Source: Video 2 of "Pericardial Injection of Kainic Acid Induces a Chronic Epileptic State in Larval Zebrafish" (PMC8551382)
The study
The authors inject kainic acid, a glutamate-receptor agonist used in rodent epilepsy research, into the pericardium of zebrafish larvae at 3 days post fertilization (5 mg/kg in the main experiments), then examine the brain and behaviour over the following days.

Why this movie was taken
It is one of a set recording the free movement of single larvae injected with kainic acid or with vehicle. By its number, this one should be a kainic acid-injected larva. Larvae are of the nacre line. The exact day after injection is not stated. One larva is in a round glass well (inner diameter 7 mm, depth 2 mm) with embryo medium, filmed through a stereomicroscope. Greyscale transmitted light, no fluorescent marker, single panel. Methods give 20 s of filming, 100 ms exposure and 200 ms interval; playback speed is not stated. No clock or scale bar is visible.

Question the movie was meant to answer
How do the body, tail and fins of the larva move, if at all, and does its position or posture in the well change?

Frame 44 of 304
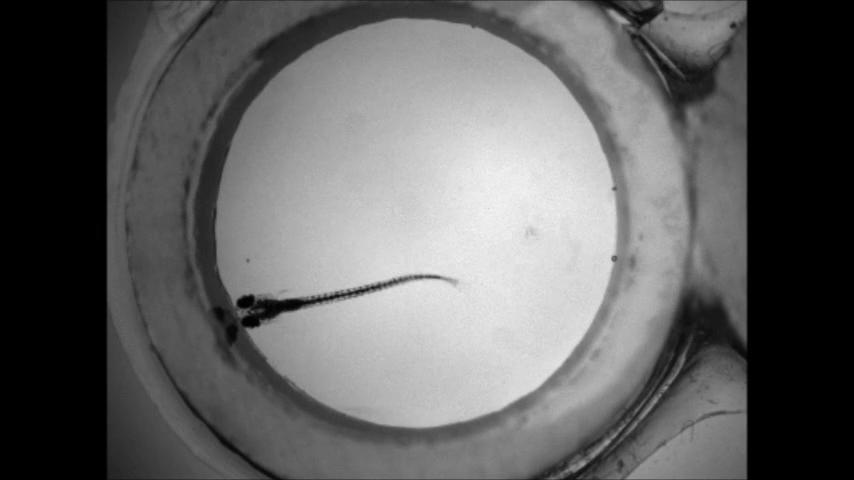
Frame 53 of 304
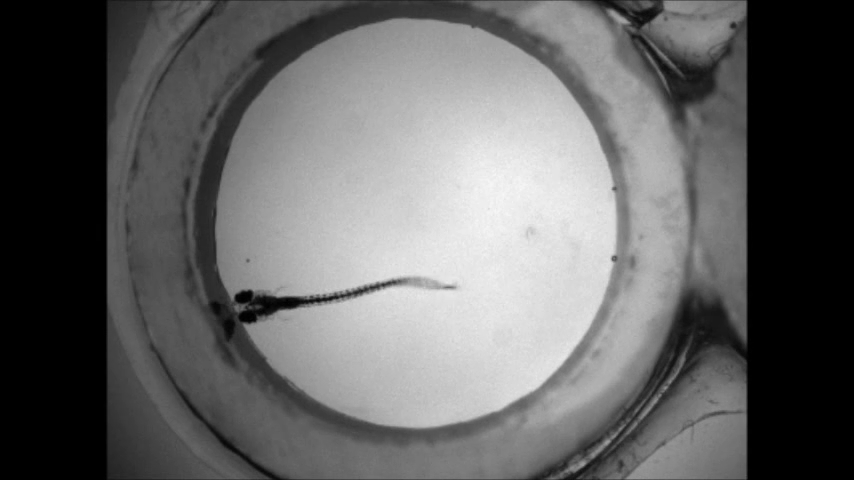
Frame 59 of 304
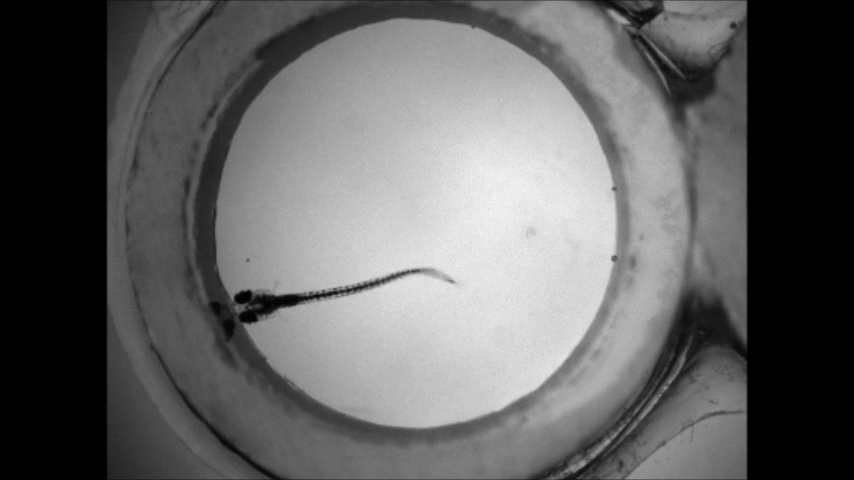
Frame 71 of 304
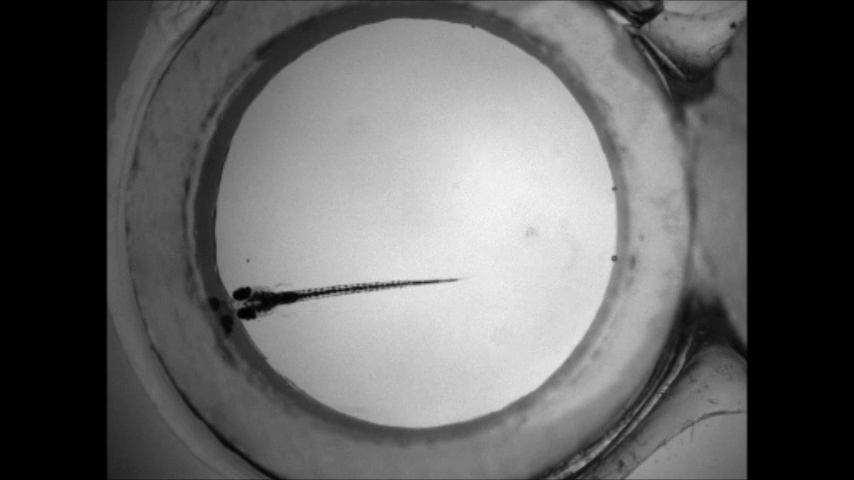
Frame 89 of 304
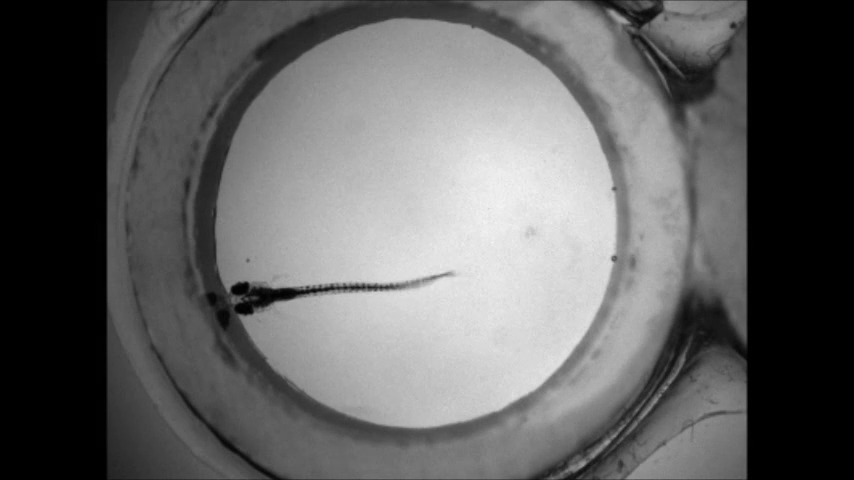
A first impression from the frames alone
Sharp, bent bodies with little blur: slow or held flexions, unless the exposure was shorter than stated. Seen: several clearly bent postures are sharp along most of the trunk and tail, notably frames 61, 147, 218, 268 and 277, with segments resolved. The smears in other bends cover one narrow sweep rather than a symmetrical fan. Established (cited in the notes): larval tails normally beat at 20-40 Hz, so a 100 ms exposure should include several cycles. Inference: if the stated exposure is right, these bends lasted around a tenth of a second with little motion, which is far too slow for ordinary swimming and closer to slow flexion, struggling or brief tonic contraction. If the exposure was shorter, they may be ordinary strokes caught at a turning point. This affects whether the behaviour should be called swimming at all, and it weakens the reading of normal short bouts.

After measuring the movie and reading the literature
Sharp tail bends reflect a short camera exposure
Some tail bends of this drug-injected fish larva do look sharp, but two sister movies suggest the camera's effective exposure was usually well below the stated tenth of a second, so sharpness alone does not show slow or held contractions.

Two things cannot be tested here: the main movie's own exposure, since its larva hardly translates and no metadata came with the frames, and tail-beat frequency, since cameras sampled five times per second. What follows is partly borrowed from sister movies.

A larval zebrafish swims by passing a rapid wave down its tail. The first reader saw sharp bends in this kainic acid-injected larva and reasoned that, with a 100 ms exposure, they must be slow or held, unless the exposure was shorter.

The sharp bends are real. The file holds 101 camera frames, each shown three times. Of 33 bent frames, 9 have almost no smear. Of the reader's five frames, two are sharp and clearly bent, two sharp but shallow, and frame 61 is smeared. Other bends are mostly S-shapes with one narrow sweep, as part of a travelling wave would give.

The second branch of the reader's argument fares better. In Movie 3, a larva circling at about 50 px per interval is sharper than a 100 ms exposure predicts in 16 of 19 chosen frames; the median equivalent exposure is 24 ms. Three frames go the other way, matching 81-137 ms. In vehicle Movie 4, both frames with large movement on each side keep compact eyes that 100 ms would smear (2 of 2). One more slowly moving vehicle frame, 273, is more degraded than predicted, and a head-template fit was ambiguous, nominally favouring a long streak.

The vehicle larva's darts show similar narrow sweeps. Smear relative to deflection is 0.28 in the kainic acid larva and 0.23 in vehicle (30 and 7 bends). Blur-free bends are commoner in kainic acid: 12 of 30 against 0 of 7, or about 10 of 28 after removing two artefacts. This speaks against a complete dismissal. But its bends are smaller, and among bends of at least 20 px the counts are 1 of 11 and 0 of 6. Only 1 of 12 consecutive bent pairs keeps its posture, about the chance rate.

I conclude that sharpness is not evidence of slow contraction in this movie. Brief strokes caught by a short exposure are the likeliest reading; a few slow, shallow bends remain possible. The cause of the bends is untested, and the comparison rests on one larva per treatment.

The paper already calls this behaviour continuous tail and body waving. Its figures and supplements that I viewed give activity, not bend timing. The nearest kinematic paper opened reports normal beats at 20-40 Hz. What remains is a methodological caution about the stated exposure.

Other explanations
(1) Exposure truly 100 ms, bends held or slow. For: stated Methods; 3 of 19 Movie 3 frames fit; vehicle frame 273 is more degraded than predicted. Against: 16 of 19 and 2 of 2 frames above; no persistence; 3 of 3 testable isolated bends show only 1-3% residual darkness at the straight position (8 other isolated bends untestable). About 8%. (2) A minority of sharp bends (such as 219, 258, 267) are genuinely slow or briefly held. For: about 10 of 28 KA bends blur-free against 0 of 7 vehicle; the 255/258 pair differs by only 2.8 px. Against: KA bends are smaller, and the difference is 1 of 11 against 0 of 6 at 20 px or more; turning points also give sharp frames. About 20%, can coexist with the best explanation. (3) Compression or repeated-frame artefact: triplets are copies of one exposure and smear follows tail geometry. Under 3%.

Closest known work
PMC8551382 (opened; source): names this behaviour continuous tail and body waving. PMC7029186 (opened, passages): nearest for kinematics; 4 dpf larvae oscillate mainly at 20-40 Hz with the largest bends very caudal; same caudal bends, but no kainic acid and adequate temporal sampling. PMC12141442 (opened, passages): 160 fps pose tracking of PTZ and genetic seizures, with whirlpool, sinusoidal convulsion and clonus-like tail beats; different convulsant. PMC11333333 (title and opening only): pilocarpine larval model. What is left as new: no biology, only the caution that the stated exposure does not match blur in two sister movies.

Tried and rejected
Head template fit for the vehicle dart: ambiguous, correlation nearly flat from 0 to 50 px and nominally best at 40 px, close to the 100 ms prediction (about 45 px), at a streak direction unlike the body axis; synthetic 8 and 20 px streaks were recovered exactly, but the target head has changed view. Replaced by eye area and edge rise; edge rise in frame 252 (6-7 px) fits a 10-20 px streak. Earlier comparison of 46 KA with 6 vehicle frames (0.31 against 0.22) used unequal selection; redone in a check. Running-median baseline falsely marks frames 210 and 213 as bends. Movie 3 blob tracking gives false jumps (frames 87, 195-198), excluded; body and motion directions differ by 10-39 degrees. No beat frequency is claimed. Crops in checks missed the tail by my error; redone in a check.

